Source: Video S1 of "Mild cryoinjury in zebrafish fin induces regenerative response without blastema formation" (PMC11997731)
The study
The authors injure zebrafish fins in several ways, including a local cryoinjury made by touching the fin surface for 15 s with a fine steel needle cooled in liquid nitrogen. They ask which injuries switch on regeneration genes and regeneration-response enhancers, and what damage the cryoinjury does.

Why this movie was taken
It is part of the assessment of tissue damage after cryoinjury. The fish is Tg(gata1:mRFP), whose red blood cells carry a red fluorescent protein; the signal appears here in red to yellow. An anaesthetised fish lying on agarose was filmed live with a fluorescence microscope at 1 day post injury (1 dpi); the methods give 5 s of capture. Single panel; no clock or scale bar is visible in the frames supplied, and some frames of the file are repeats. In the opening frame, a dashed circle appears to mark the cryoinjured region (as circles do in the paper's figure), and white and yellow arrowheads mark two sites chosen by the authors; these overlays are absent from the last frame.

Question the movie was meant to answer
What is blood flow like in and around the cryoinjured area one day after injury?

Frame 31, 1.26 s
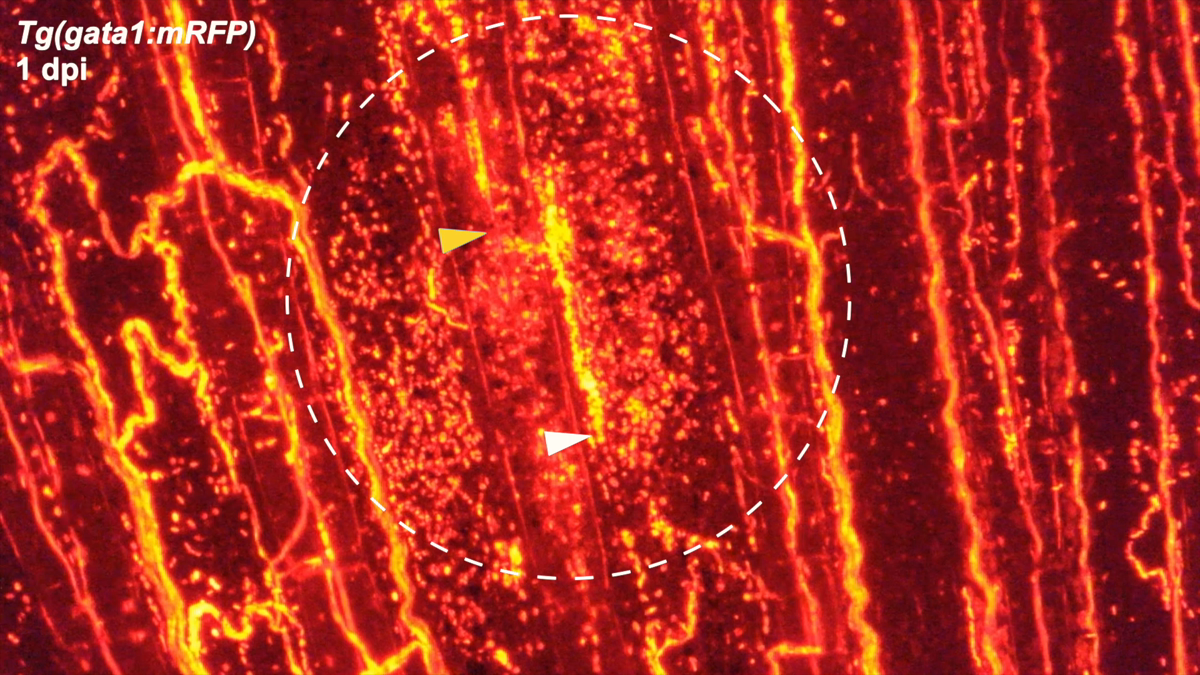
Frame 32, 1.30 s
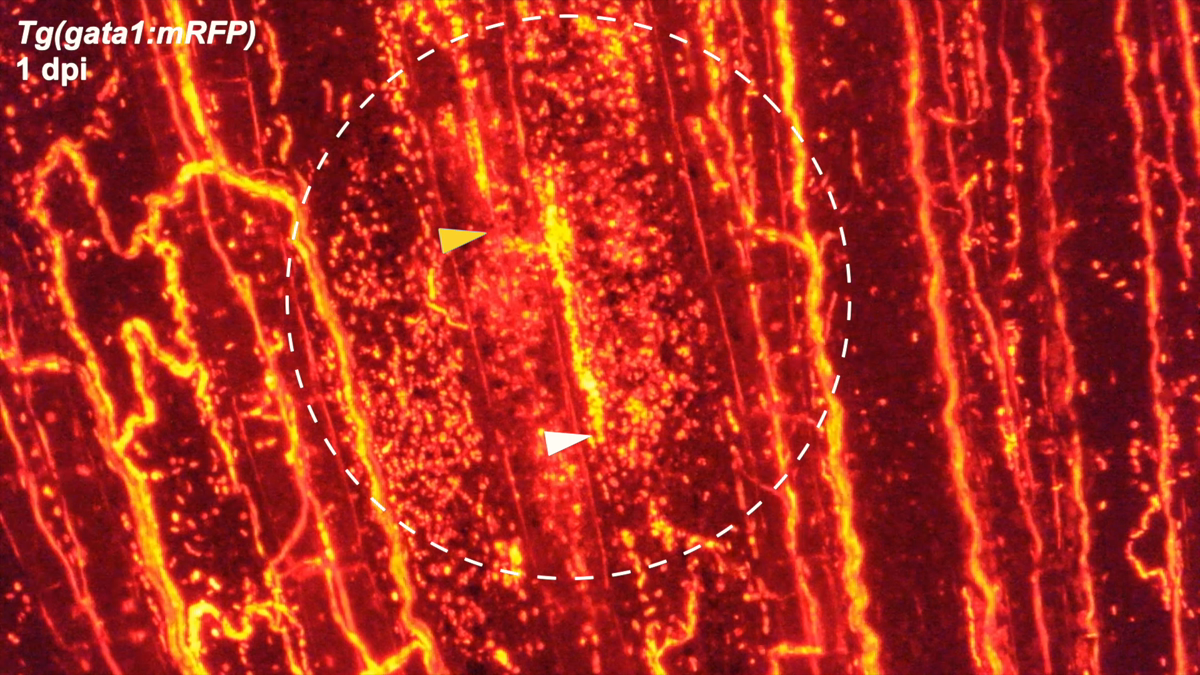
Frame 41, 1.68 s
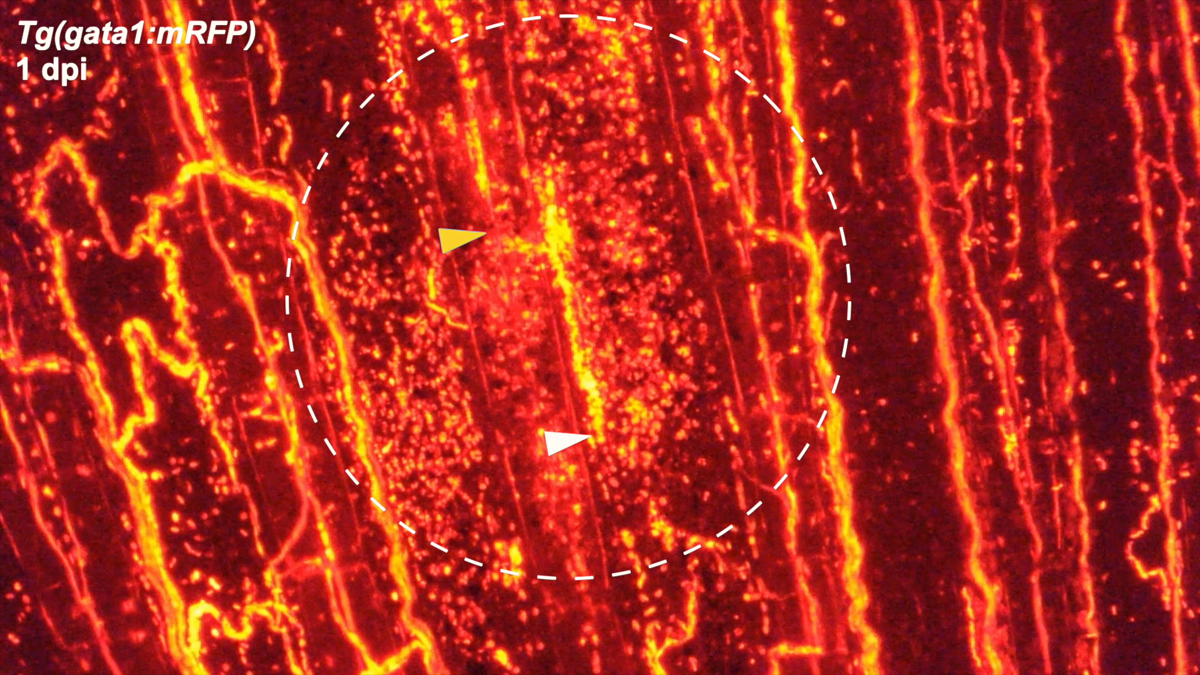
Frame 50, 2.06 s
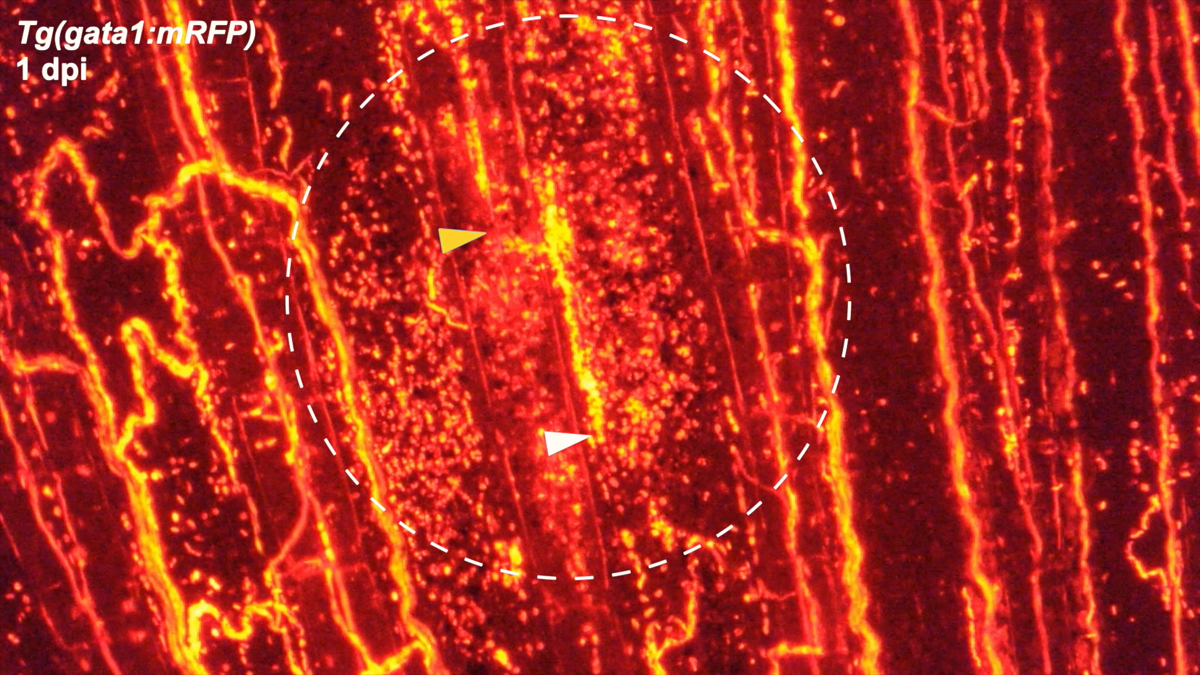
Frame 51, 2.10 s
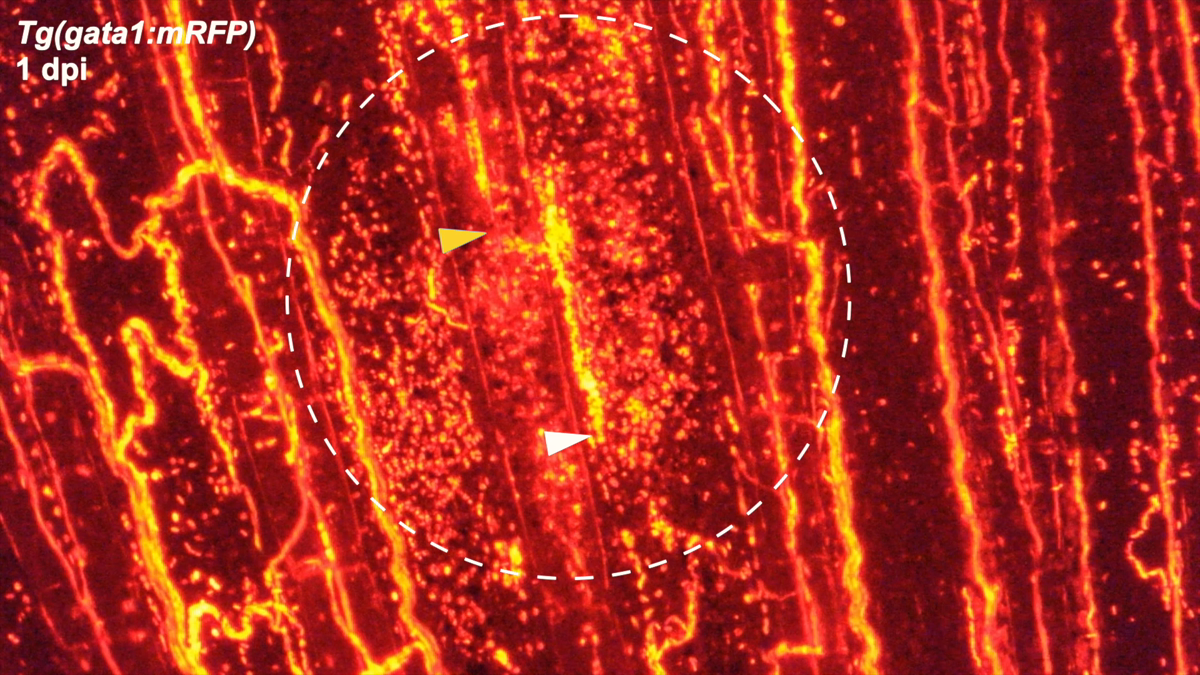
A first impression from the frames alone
Repeating relay: a cross-link in the ray fills, then a hooked capillary emerges on the other side of the vein and heads toward the wound. Frames: the lower cross-link shows cells at about 1.1–1.7 s, and a stub appears on the opposite side of the large vessel at 2.10 s, becoming a hook by 2.90 s. The cross-link fills again at about 3.7–4.45 s, the stub reappears at 4.50 s and the hook at 5.00 s. Inference: the two pieces may be one capillary passing over or under the vein, carrying blood from the ray toward the injury's margin. This would explain why cells seem to leave a vessel that flows toward the fin base. The lag is similar in both passages, but two repeats could be chance.

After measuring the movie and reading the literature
A fin capillary may cross a vein
In one zebrafish fin, blood cells in a fine side-branch of a ray twice vanished beside a large vein and shortly afterwards filled a capillary on its other side, which may mean that one small vessel crosses the vein, though a second movie supports this only in part.

Each ray of the zebrafish fin holds an artery within the bone and a vein on either side (PMC4275597). The first reader proposed that, in the intact ray beside a cryoinjury, a fine cross-link and a hooked inter-ray capillary are one vessel that crosses the flanking vein.

First, the limits. Nothing here labels the vessel wall or gives depth, so continuity cannot be proved. The strictest test that could be run came out against a simple relay: in the 3 dpi movie only 2 of 4 filled and 4 of 7 empty periods of the cross-link were followed by the same state in the hook eight frames later, no better than shifted data.

The observation itself holds. About 14 of the 120 frames are distinct exposures, about 0.4 s apart, without drift. In 2 of 2 passages at 1 dpi a lit segment goes from cross-link to stub, apex, descending limb and hook bottom. The stub is earlier than stated, with lags of one to two exposures. Between 1.2 and 14% of other dynamic sites match as well, depending on the part of the hook used.

At 3 dpi the same two pieces flank the same vein. Cells in the cross-link move toward the vein. Overall it leads the hook by 7-9 frames (r 0.40-0.47; 1.5% of 2918 control sites match), but this rests on the first half of the movie (r 0.73 against 0.23), and shift tests are not significant. Faint oblique streaks on the vein join the two pieces in a few frames, and their timing fits a crossing; 3.8% of dummy lines do as well. The vein appears to flow down the image, and the hook leaves it upstream of the cross-link. Against this, the vein just upstream correlates with the hook almost as strongly (r 0.37).

I keep a crossing branch as the best reading, at about 55%, with filling from the vein (22%) or a mixed feed (12%) as serious rivals.

'Toward the wound' is too wide. The capillary reaches the edge of the marked circle; at 1 dpi one limb runs into the neighbouring ray's vein, and at 3 dpi a branch returns toward the same vein. The path exists on both days, so it is more likely ordinary anatomy than a response, but no uninjured movie tests this.

The source paper treats congestion and recovery, not this route. Papers opened give artery, paired veins and connecting capillaries. What is left as new is small: one possible crossing, at one site, in one fin.

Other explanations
(a) Cross-link empties into the vein and the hook is filled from the vein: about 22%. For: vein upstream correlates with hook (r 0.37, lag 0), event test fails. Against: hook leaves upstream of the cross-link contact; oblique streaks; order at 1 dpi.
(b) Mixed feed: the crossing branch plus the vein or the upper cross-link: about 12%. For: hook often fills without a clear cross-link event (11 hook fillings, 4 cross-link fillings). Against: upper-link signal predicts the hook poorly (r at most 0.17).
(c) Chance match of two intermittent vessels: about 7%. For: 2 passages only; unrelated sites reach r 0.95. Against: same lead in the first half of S2.
(d) Shared pulsation or upstream feed: about 3%. Against: lit segments step along the path. The ray vessel itself leads the hook weakly (r 0.30 at 4 frames) but not the cross-link.
(e) Repeated frames, drift or display: about 1%.
(f) Wound-induced growth: a separate claim, untested; the path is already perfused at 1 dpi and present at 3 dpi, so pre-existing anatomy is likelier (inference; no pre-injury movie).

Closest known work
Nearest: PMC4275597 (opened, passages): in the zebrafish fin each ray has a medial artery inside the bone, flanked by two veins outside it. Same: with this plan, a branch from artery to inter-ray tissue would have to pass a flanking vein. Differs: no such branch or blood-cell traffic in the passages read.
PMC8484481 (opened, passages): a supplying artery and two veins per ray with connecting capillaries; no crossing described there.
PMC12924073 (opened, passages): artery and vein diameters only.
PMC4920184 (opened, passages): severe fin cryolesion stops circulation; no neighbouring supply route in passages read.
PMC10867005 and PMC7044189 (opened): nothing relevant found.
Left as new: at most a live view of one possible crossing at one site.

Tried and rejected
Event-by-event prediction in S2: 2 of 4 filled, 4 of 7 empty periods, not above chance; a looser overlap count (4 of 4, 6 of 7) has no null and is not used. Halves of S2: r 0.73 and 0.23 at 8 frames. Circular shifts in S1: not decisive. Map of best lagged correlation: noisy, cross-link visible but not unique. Position-lag ridge through the vein: lost, r 0.16-0.38. Segment speeds (2.4 and 4.8 px/frame): too short and repeated frames, not used. Direction in the ray vessel: symmetric, so arterial identity unmeasured; frame-shift direction in the cross-link also symmetric, but its right part leads its left part by 2 frames. Flanked-line test contaminated by the hook at -8 to -12 px; repeated with right flank only.

